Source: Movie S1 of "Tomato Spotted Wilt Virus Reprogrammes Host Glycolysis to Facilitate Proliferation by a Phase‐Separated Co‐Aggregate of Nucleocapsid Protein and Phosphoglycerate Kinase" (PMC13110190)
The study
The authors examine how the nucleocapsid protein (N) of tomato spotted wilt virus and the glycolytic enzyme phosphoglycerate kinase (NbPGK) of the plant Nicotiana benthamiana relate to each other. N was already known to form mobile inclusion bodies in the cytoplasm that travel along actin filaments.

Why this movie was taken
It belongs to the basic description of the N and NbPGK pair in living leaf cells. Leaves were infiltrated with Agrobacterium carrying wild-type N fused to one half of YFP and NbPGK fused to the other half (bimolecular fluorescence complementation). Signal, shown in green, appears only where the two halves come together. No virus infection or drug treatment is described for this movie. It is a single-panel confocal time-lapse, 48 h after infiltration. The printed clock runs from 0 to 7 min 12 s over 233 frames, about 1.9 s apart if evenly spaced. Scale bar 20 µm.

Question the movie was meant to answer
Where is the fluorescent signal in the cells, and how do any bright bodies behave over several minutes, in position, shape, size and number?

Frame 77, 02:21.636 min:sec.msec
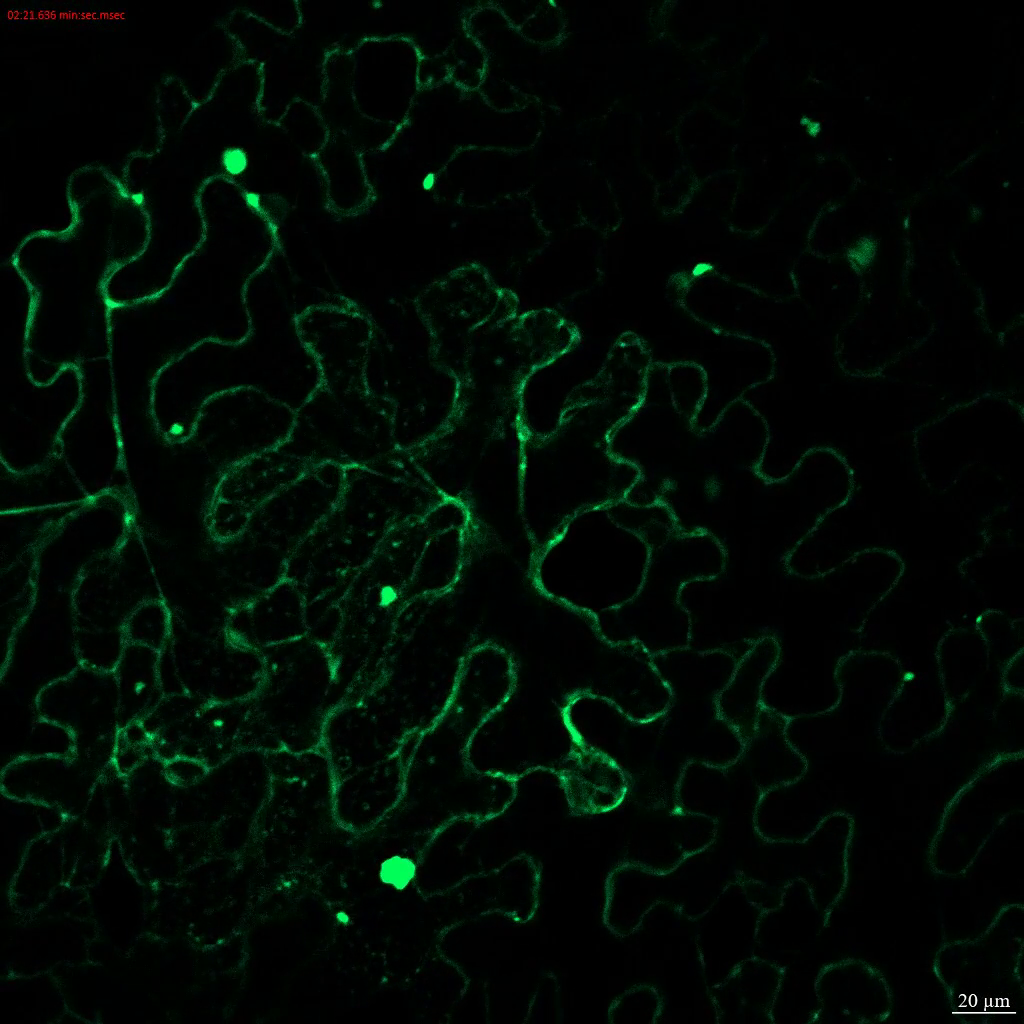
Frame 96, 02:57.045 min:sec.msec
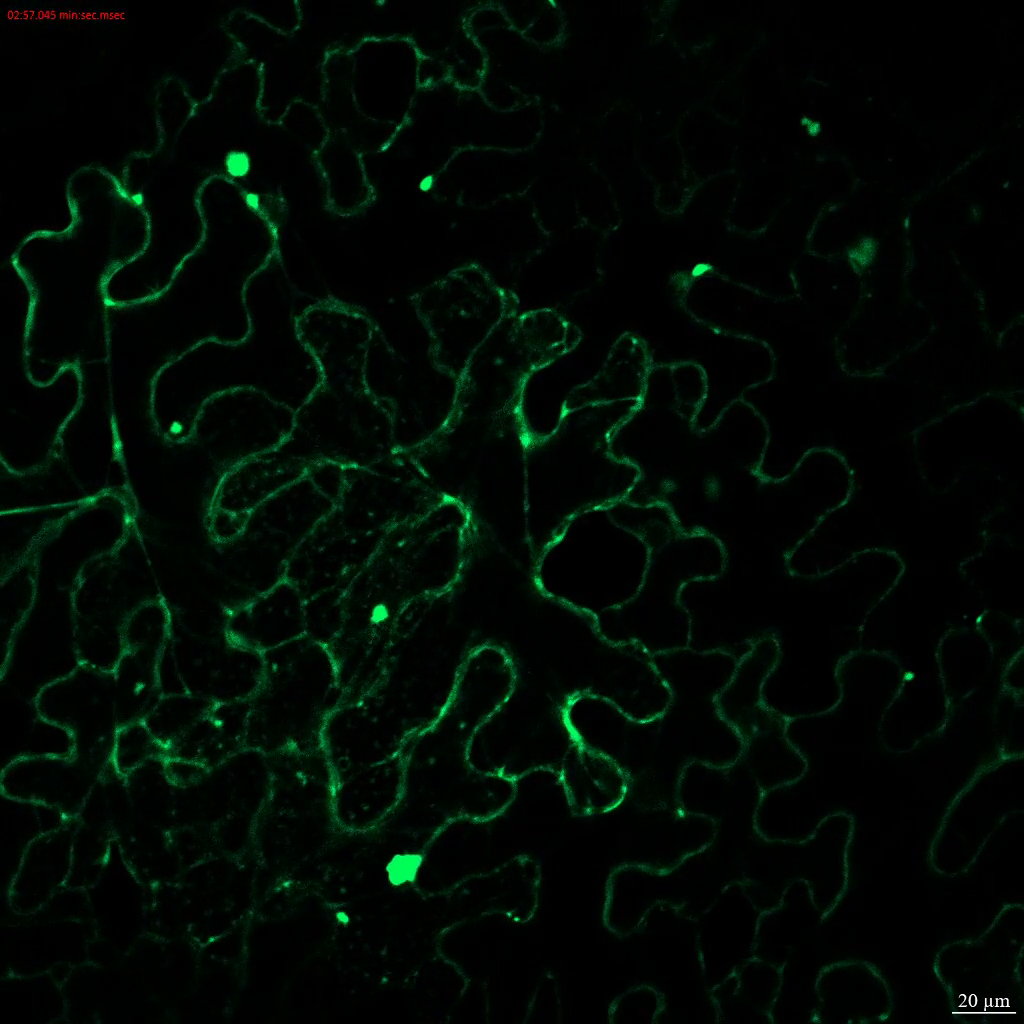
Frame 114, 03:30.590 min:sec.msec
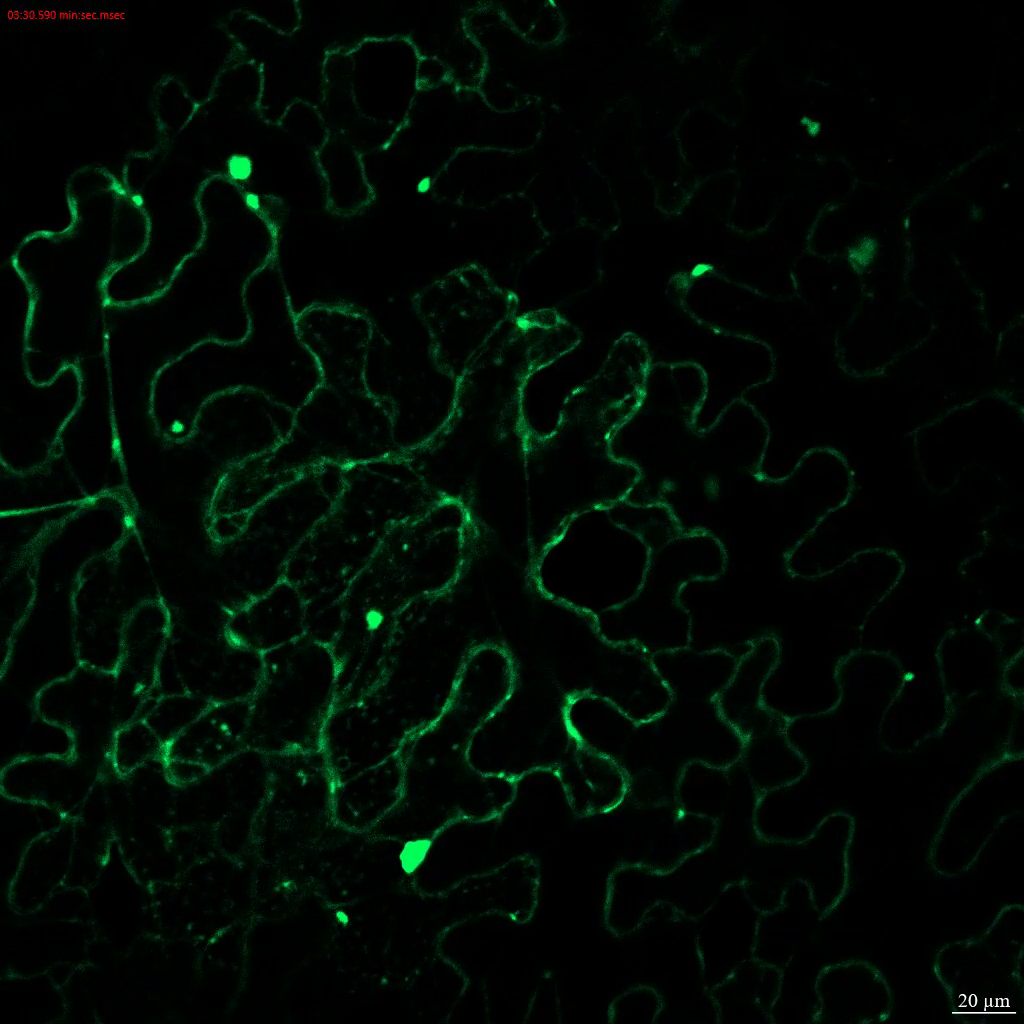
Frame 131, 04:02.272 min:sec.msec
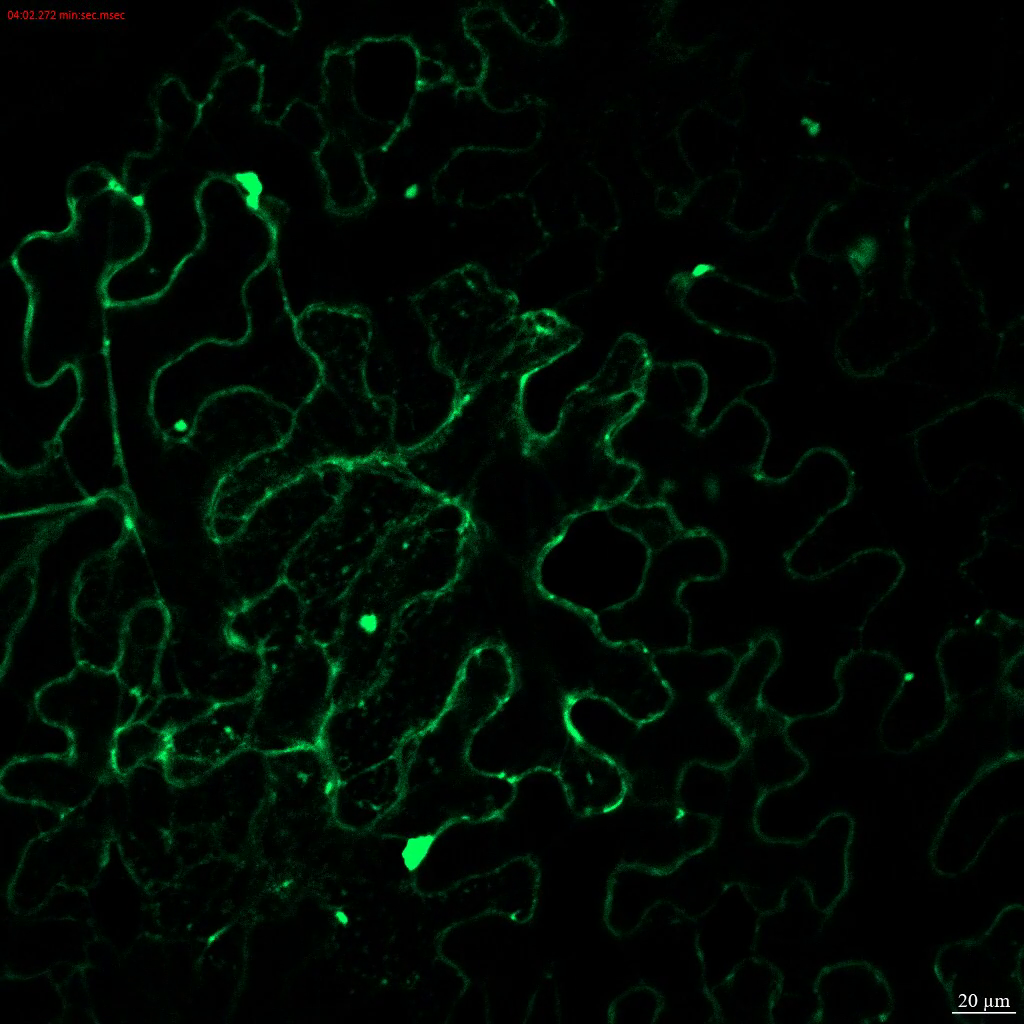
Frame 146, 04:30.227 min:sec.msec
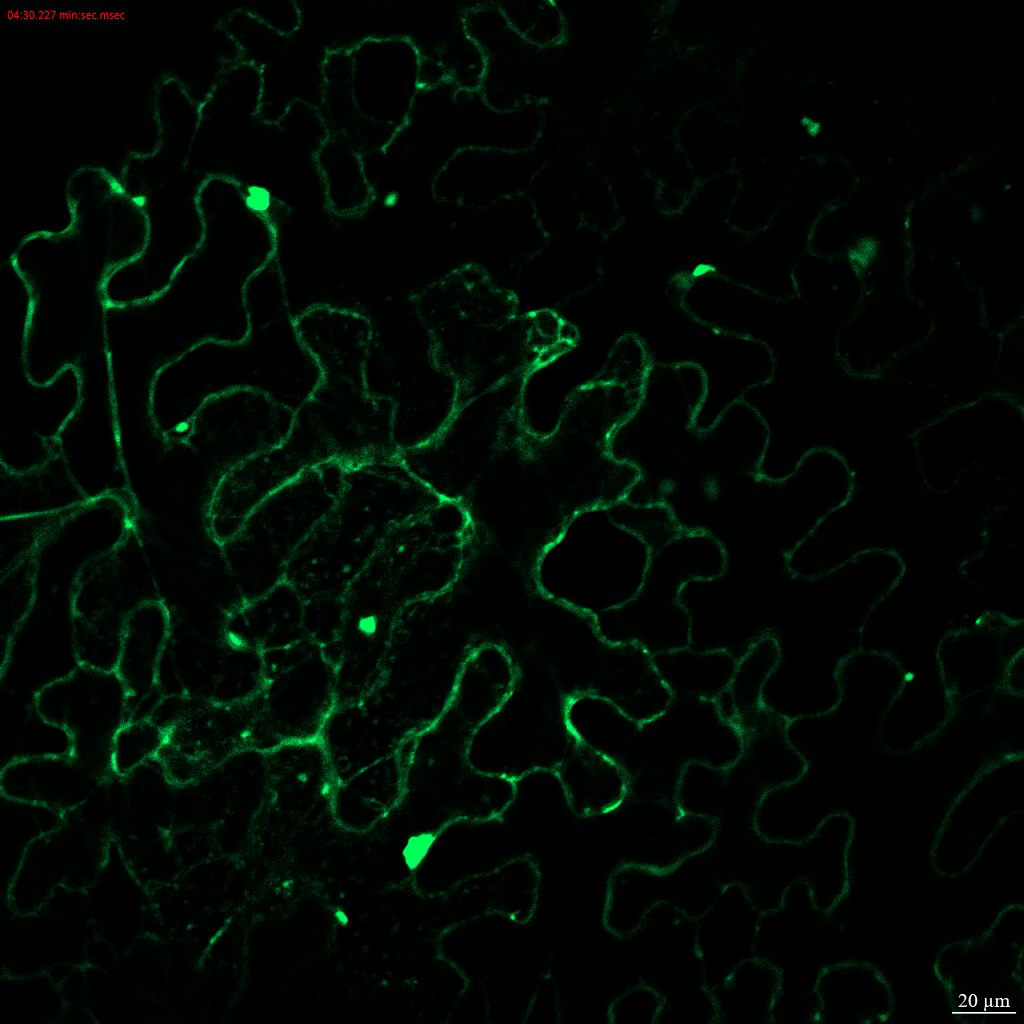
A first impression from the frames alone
A diffuse crescent of complex brightens and collapses into a stable compact inclusion. Seen: a fan or crescent of diffuse signal brightens over roughly two minutes, then between about frames 146 and 153 the crescent is replaced by a compact, nearly saturated body that keeps its place and size to the end. The loss of the crescent at the moment the body appears is what conversion of the pool would produce. Established: condensates can nucleate when the local concentration passes a threshold. Inference: streaming may pool complex until it condenses locally. Alternatives are a deeper body rising or rotating into focus, or cytoplasm gathered around an unlabelled organelle such as the nucleus.

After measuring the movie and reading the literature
A diffuse glowing patch tightens into an inclusion
In one place in one leaf-cell movie, a dim crescent of viral protein paired with a host enzyme sharpens over about 17 seconds into a small, very bright body that then stays put, but a single focal plane cannot tell whether the body formed, changed shape, turned or moved into view.

What cannot be settled comes first. Deciding whether this inclusion formed, reshaped or moved into view needs a z-stack, unsaturated detection and a nuclear marker. None exists in the movies opened. This is 1 event in 1 lobe of 1 movie, with no repeat found in 4 other movies, of which two were only sampled and S3 candidates were not inspected.

The observation itself is real. In a lobe left of the central inclusion, a lens-shaped crescent of N-PGK signal sharpens into a compact saturated body that remains to the end. The abrupt part lasts about 17 s, frames 142-151. Half-maximum area had already fallen from 31 µm² to roughly 12-16 µm² and then stays near 15. No splice, frame drift or neighbour focus step explains it.

The first reader missed the beginning. From frame 1 a small near-saturated spot sits about 6 µm further up the lobe. It slides down, smears into the fan by frames 60-73, partly tightens near 118, loosens, and tightens finally at 142-151. The order is compact, spread, compact, which speaks against a diffuse pool condensing for the first time.

The proposed light-budget test is inconclusive. The crescent's tail dims as the body brightens and the aperture total rises 5-12%. But about 60-75 of 155 half-maximum pixels are clipped, and the total later falls by 9k with the body unchanged, more than the step itself. The tail and body masks also came from the same event, so their anticorrelation is partly built in.

One comparison leans away from simple focal entry. Three other bodies that dimmed, two in S2 and one in S1, held 56-71% of their flux at peak about 200; the target held 84-96%. None of the three is proven to be defocused, and tracking of the S1 body failed for some frames. Against this, blurred copies of the final body explain 84-96% of the crescent's variance, so depth stays open, as does a flat body turning edge-on.

Brightness alone proves little: cytoplasm in another lobe saturated and dispersed without leaving a body. Persistence sets this event apart.

My best guess is an already concentrated, streaming mass gathered, reshaped or turned (45%); arrival from depth 25%, new condensation 20%, unlabelled organelle 10%. The source paper uses this movie for a fusion elsewhere (Figure 1e) and does not mention the event in the passages read. The nearest opened paper, PMC12451621, shows N-GFP redistributing into aggregates over days.

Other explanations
1. New condensation from a diffuse pool (first reader), about 20%. For: tail dims as core gains, sudden sharpening, lasting body. Against: a near-saturated compact spot came first; concentration rose and fell at 118-126; no proof that no body was hidden; 1 event.
2. Pre-existing body entering the focal plane, about 25%. For: blurred copies of the final body account for 84-96% of the crescent's variance, best blur 4, 3, 2.5, 3, 3, 3, 2, 1.5 px in time order; a thin strand sweeps toward it at frames 130-150. Against: best-fit offset is not steadily shrinking (it grows to 3 px each way at 139-142 and then falls to 1); flux retained better than in the 3 dimming bodies; no focus step in neighbours. The fit does not discriminate, since condensation would also look smooth.
3. Cytoplasm round an unlabelled nucleus or plastid, about 10%. For: lens at frames 60-100 could be nucleus-sized; N can lie near the nucleus (PMC12451621). Against: the end state is a filled, saturated body of about 15 µm². No marker, untested.
Control for streaming: cytoplasm in the right-hand lobe of S1 reached 143 saturated pixels at frame 44 and dispersed by 75 (1 of 1 inspected), so brightness alone does not show a body. A compact S2 body near (228, 945) also spread into cytoplasm, the reverse order; not analysed.

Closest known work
Nearest: PMC12451621 (passages opened): TSWV N-GFP goes from nuclear periphery and cell margins at 2 dpi to cytoplasmic aggregates by 4 dpi; same protein and direction, but over days and without following single bodies. PMC13110190 (source, opened): same movie, fusion, fission and FRAP only. PMC8887900 (passages opened): rhabdovirus P granules in N. benthamiana epidermis traffic on ER/actin and fuse; same cell type, different protein, and no crescent-to-body step in the passages read. PMC5498545 (passages opened): rabies Negri bodies vanish on hypotonic shock and inclusions reform in 10-15 min; live, but mammalian cells, after shock, slower. Earlier TSWV N work cited by the source (Feng 2013, Zan 2025) was not opened; a search for the latter did not return it. Left as new: one live, unperturbed, roughly 17 s crescent-to-body transition, mechanism unknown.

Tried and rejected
Blur-and-shift fit of the final body to the crescent: does not separate defocus from condensation. Gaussian extrapolation of the clipped core (amplitude 234 to 414, fitted flux 44-50k to 49k): residuals 12-19 grey levels, not relied on. Tail-versus-body correlation: masks selected from the same event, so weak evidence. Neighbour focus metrics: no step, but they cannot see one body's own depth. Cross-correlation in the 'top' region gave large shifts, apparently locked on a moving body; ignored. Splices, bleaching and frame drift: not supported.

